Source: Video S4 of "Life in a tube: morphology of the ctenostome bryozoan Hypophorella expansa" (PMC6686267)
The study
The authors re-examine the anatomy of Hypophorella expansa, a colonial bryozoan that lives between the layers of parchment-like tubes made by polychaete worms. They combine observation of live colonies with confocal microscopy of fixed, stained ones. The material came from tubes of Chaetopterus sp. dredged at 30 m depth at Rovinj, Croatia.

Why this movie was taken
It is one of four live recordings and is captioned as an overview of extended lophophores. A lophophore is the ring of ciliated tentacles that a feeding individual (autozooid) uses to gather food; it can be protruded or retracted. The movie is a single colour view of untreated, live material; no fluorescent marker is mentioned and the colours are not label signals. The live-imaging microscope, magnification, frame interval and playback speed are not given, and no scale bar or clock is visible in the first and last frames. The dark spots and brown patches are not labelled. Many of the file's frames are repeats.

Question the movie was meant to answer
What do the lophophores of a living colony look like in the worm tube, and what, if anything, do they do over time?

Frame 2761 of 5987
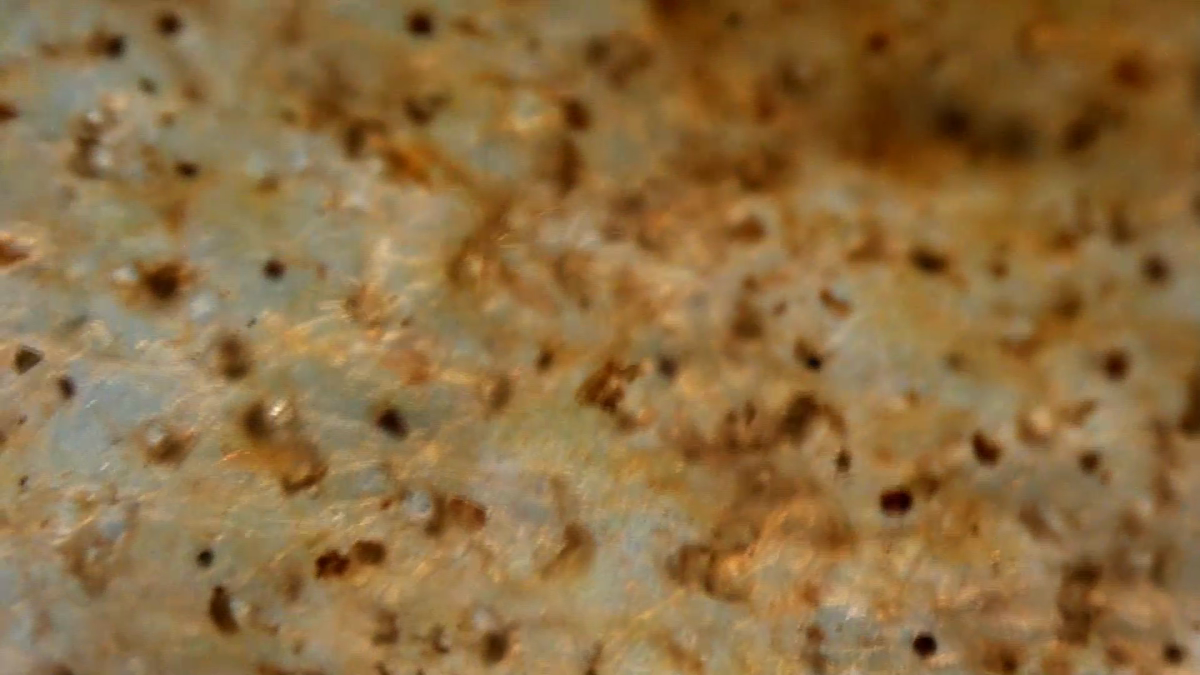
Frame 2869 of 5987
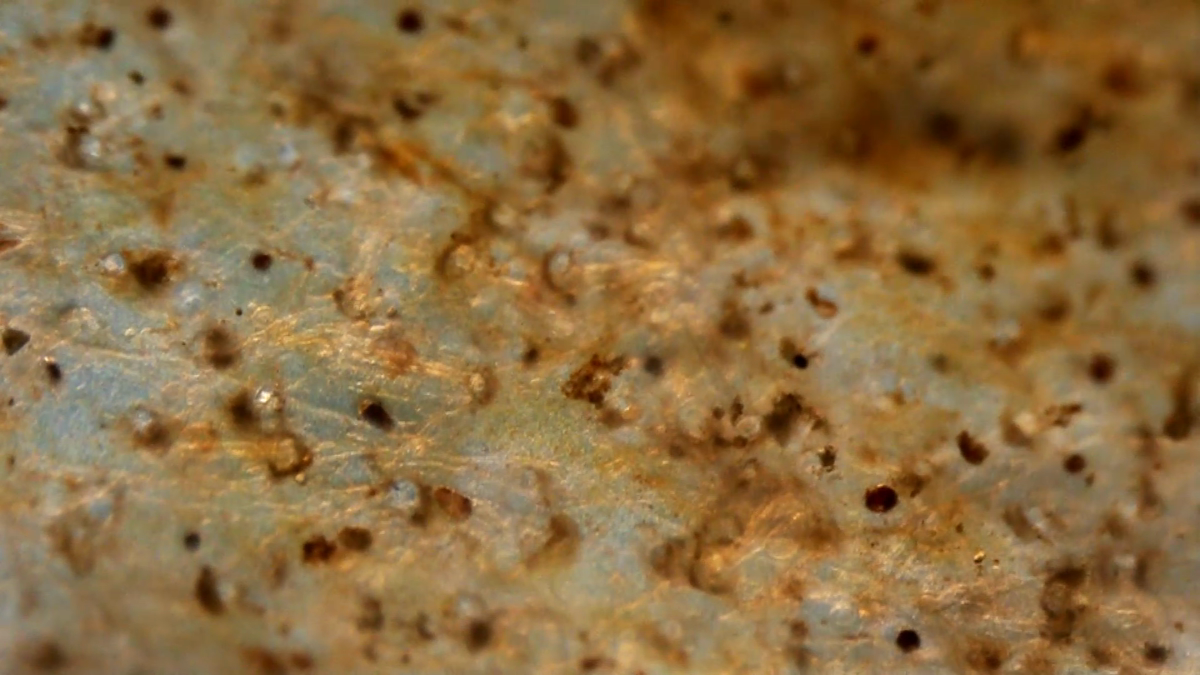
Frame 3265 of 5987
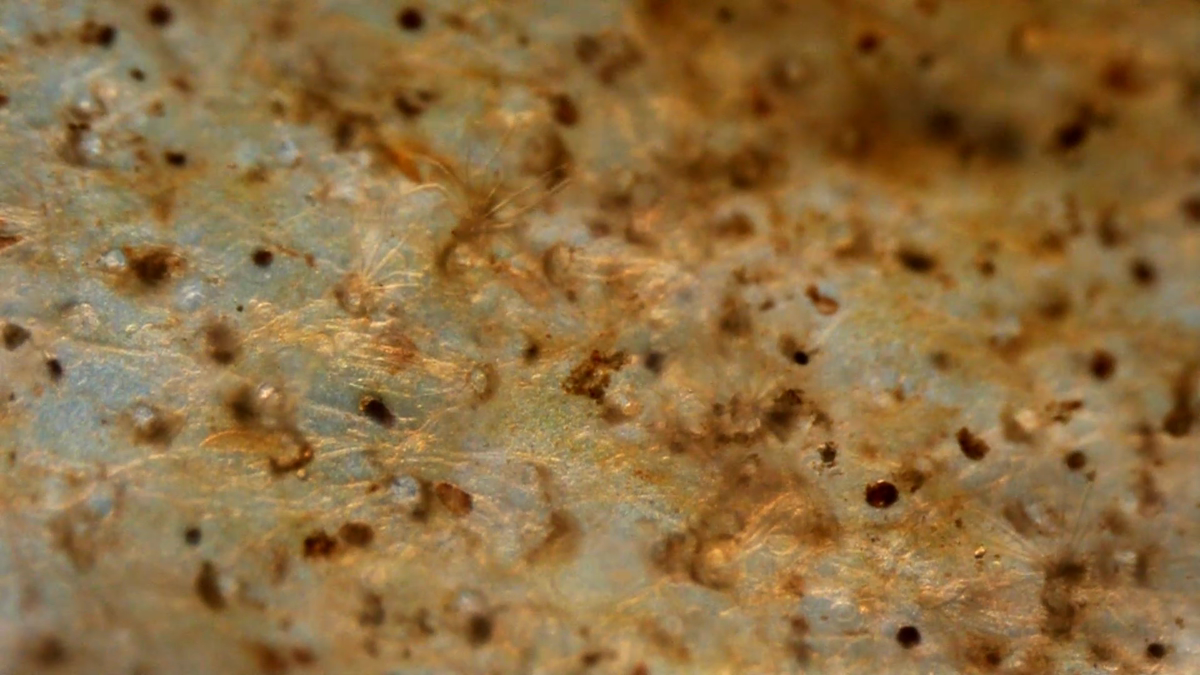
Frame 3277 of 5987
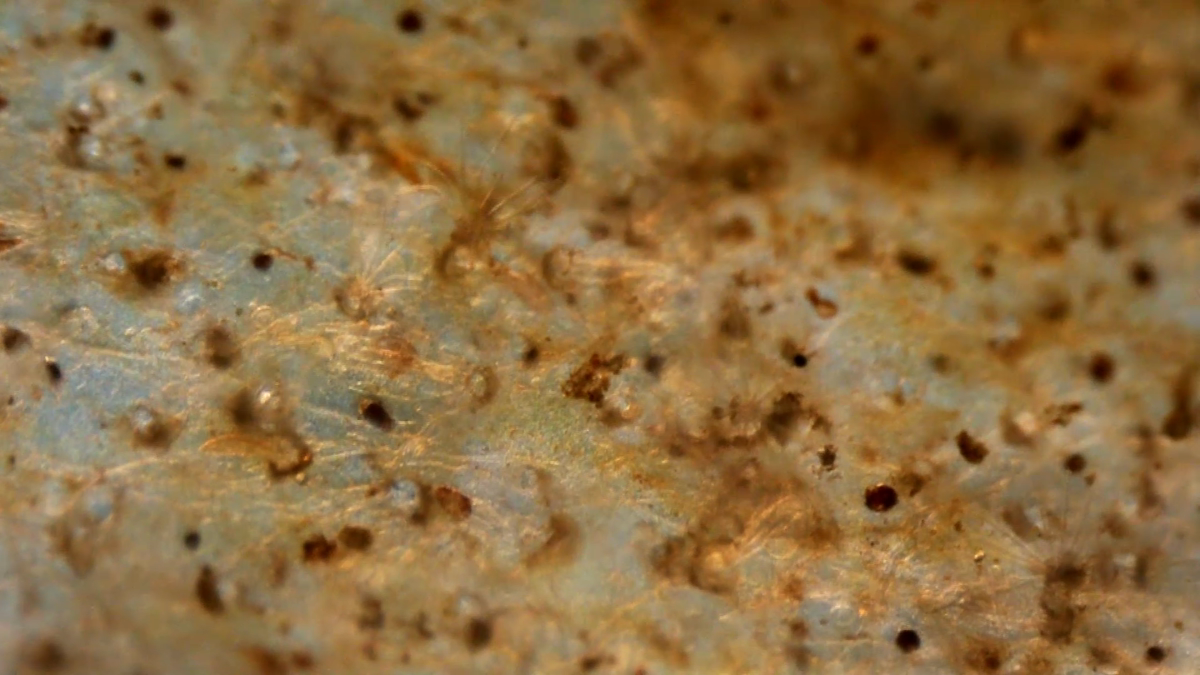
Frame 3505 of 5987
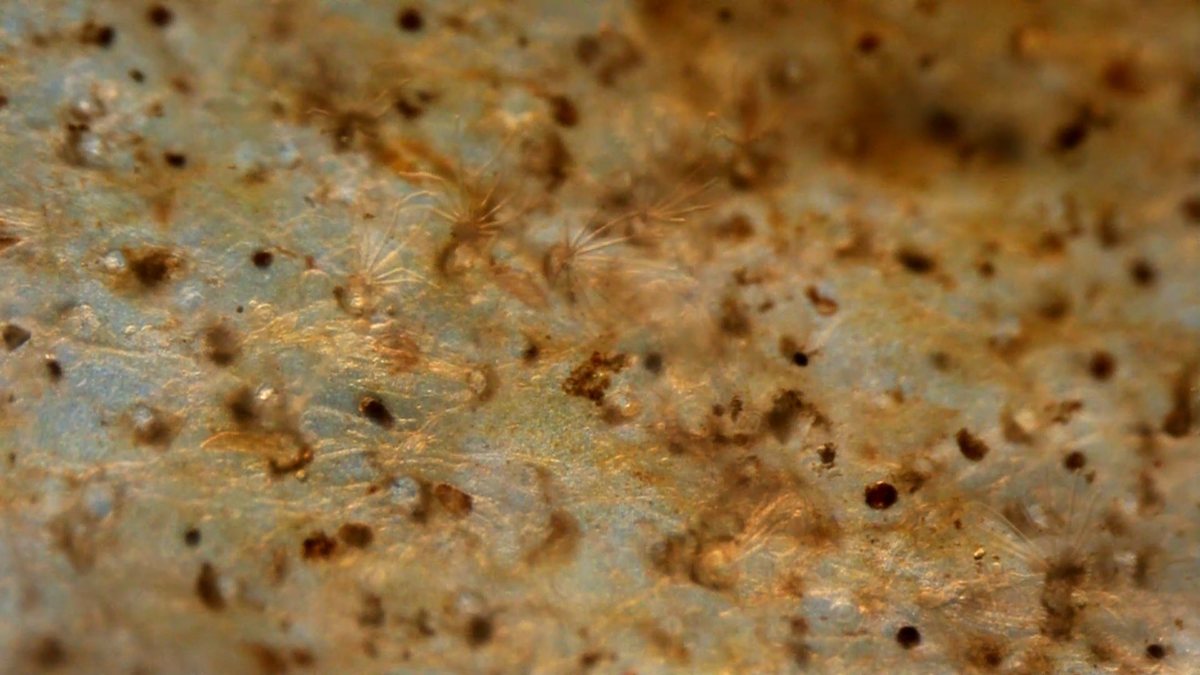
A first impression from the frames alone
Two neighbouring zooids swap which is easier to make withdraw between two successive jolts. At the first disturbance (2751 to 2781) the third zooid lost its fan, while its neighbour nearest the dark wall stayed out until the second blur, near 2841. At the later disturbance (3505 to 3601) the neighbour went bare, and the third zooid kept a short fan or came back almost at once. The third zooid was also the later of the two to re-evert (about 3371, against before 3265). A fixed sensitivity for each zooid does not explain this. Unequal local stimulation, recent history (habituation, or a refractory state after late re-eversion) or a different direction of jolt could. The reversal is seen; the cause is inferred.

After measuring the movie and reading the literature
Two neighbouring moss animals swap startle order
In one pair of neighbouring colony members, the one that hid first at a slight disturbance still had its tentacles out early in a later, larger one, when its neighbour had already hidden; this happened once and its cause is unknown.

What could not be tested comes first. The two bumps were not equal, the stimulus at each animal is unknown out of plane, and only every tenth frame exists. A focus-calibrated check did not confirm that zooid B stayed out at the height of the second bump: its score there (3551-3571) is close to that of a withdrawn zooid under similar blur.

Hypophorella zooids feed by holding a tentacle crown out through a hole in the worm tube. The claim is that two neighbours reversed their order of withdrawal between two bumps. It is seen in 1 pair, over the 2 jolts that can be scored.

In the first, the field blurred and the wall moved under 10 pixels. Four of six zooids judged, B among them, lost or nearly lost their fans; A, on the brown column, was still fanned at 2781-2801, where B scores as withdrawn. A followed with the second pulse, by 2821. A reddish body under A, probably its gut, gives a second sign of A's state and agrees.

A came back out at about 3111 and B at about 3361. In the second jolt the wall slid far more. A's gut sign fell between 3511 and 3521, and at 3531, after 66 pixels, A was bare while B scored clearly as out. B then shortened, may have withdrawn briefly, and was fanned again at 3581, while A was still bare. So B went first in one event, and A in the other.

Neither zooid was seen to withdraw in 56 sampled frames before the first jolt, although B is faint in the earliest, which supports but does not prove that the jolts were the trigger. In-plane wall movement does not explain the order, since the two sites moved almost alike, B slightly more. Local flexing or flow, recent re-eversion and plain chance remain open. After a third move B was bare and A's gut looked extended, order unseen.

Videos S2 and S3 offer no test. The passages read in the source paper do not report this, and Fig. 1f is a still of the same cluster with both fans out. The closest paper opened, on Stephanella, describes zooids that respond independently to tapping and, later in one video, retract fully only to strong stimuli. What is left as new is a single reversal in a single pair: real, small, and no evidence for any one mechanism.

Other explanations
Rivals 1-3 can overlap; the figures are chances that each is the main cause. 
1. Local mechanics: stimulus direction, out-of-plane flexure or flow at each pore (about 40%). For: jolt 1 is a focus shift then an upward move, jolt 2 a large down-left slide. Against: in-plane motion nearly equal, B's slightly larger.
2. Recent history: B less responsive soon after re-everting (about 20%). For: B had been out about 150 frames at jolt 2, A about 400. Against: one case; B may have gone in briefly at 3551-3571; jolt 3 order unseen.
3. Chance in each zooid's response (about 30%). For: only two trials. Against: B's response runs opposite to stimulus size, as far as size is known.
4. Blur artefact or swapped identities (about 5%). Against: landmarks register; B scores 'in' at 2781-2801 near focus and 'out' at 3531; A's gut agrees.
A separate question, not a rival cause: did B withdraw fully but briefly at about 3551-3571 (about 35%)? If so, B was later than A rather than resistant; the order still differs from jolt 1.

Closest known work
Nearest, opened by keyword: PMC5146909 (Stephanella hina). Same: bryozoan zooids are mechanically stimulated, tapping one does not affect its neighbours, vibration of the cystid wall is said to cause simultaneous retraction, and in a tapping video only strong stimuli gave pronounced retraction in the latter part. Different: a freshwater phylactolaemate, and no reversal of order between two neighbours in the passages read. What is left as new: one such reversal, in one pair, in Hypophorella. 
PMC6686267 (source, opened by keyword): same movie, no behavioural comparison. 
PMC5012098 (opened by keyword): ctenostome anatomy; its references point to reviews of autozooidal behaviour I did not read. 
PMC11418027, PMC7263296, PMC10913646, opened by keyword: nothing on jolt responses. 
PMC11340592, PMC4728351 (search hits, not opened): habituation in general; within-individual variation in fish escape. 
Eight searches found no report of reversed withdrawal order between neighbouring zooids; the classic bryozoan behaviour literature is probably mostly outside this collection.

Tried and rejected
Generic radial fan index: drops with blur, stays high at one background patch, and reads low for B at 3521 and 3551-3571. Blur-calibrated fan score, run as a further check: separates in from out when sharp, but the two merge at heavy blur (sigma 3), so 3521, 3551 and 3561 stay undecided. Whole-cluster template: fails in jolt 2 (0.09 at 3551), replaced by pore-level templates. Template-difference score for B: weak, at most about 0.13. Jolt 3 as a third trial: cluster leaves the view. My earlier statement that B's tentacles are visible at every sampled frame of jolt 2 is withdrawn as too strong. Brightness dip near 97-145: A stays out, and no withdrawal of B was evident, in the sampled frames.

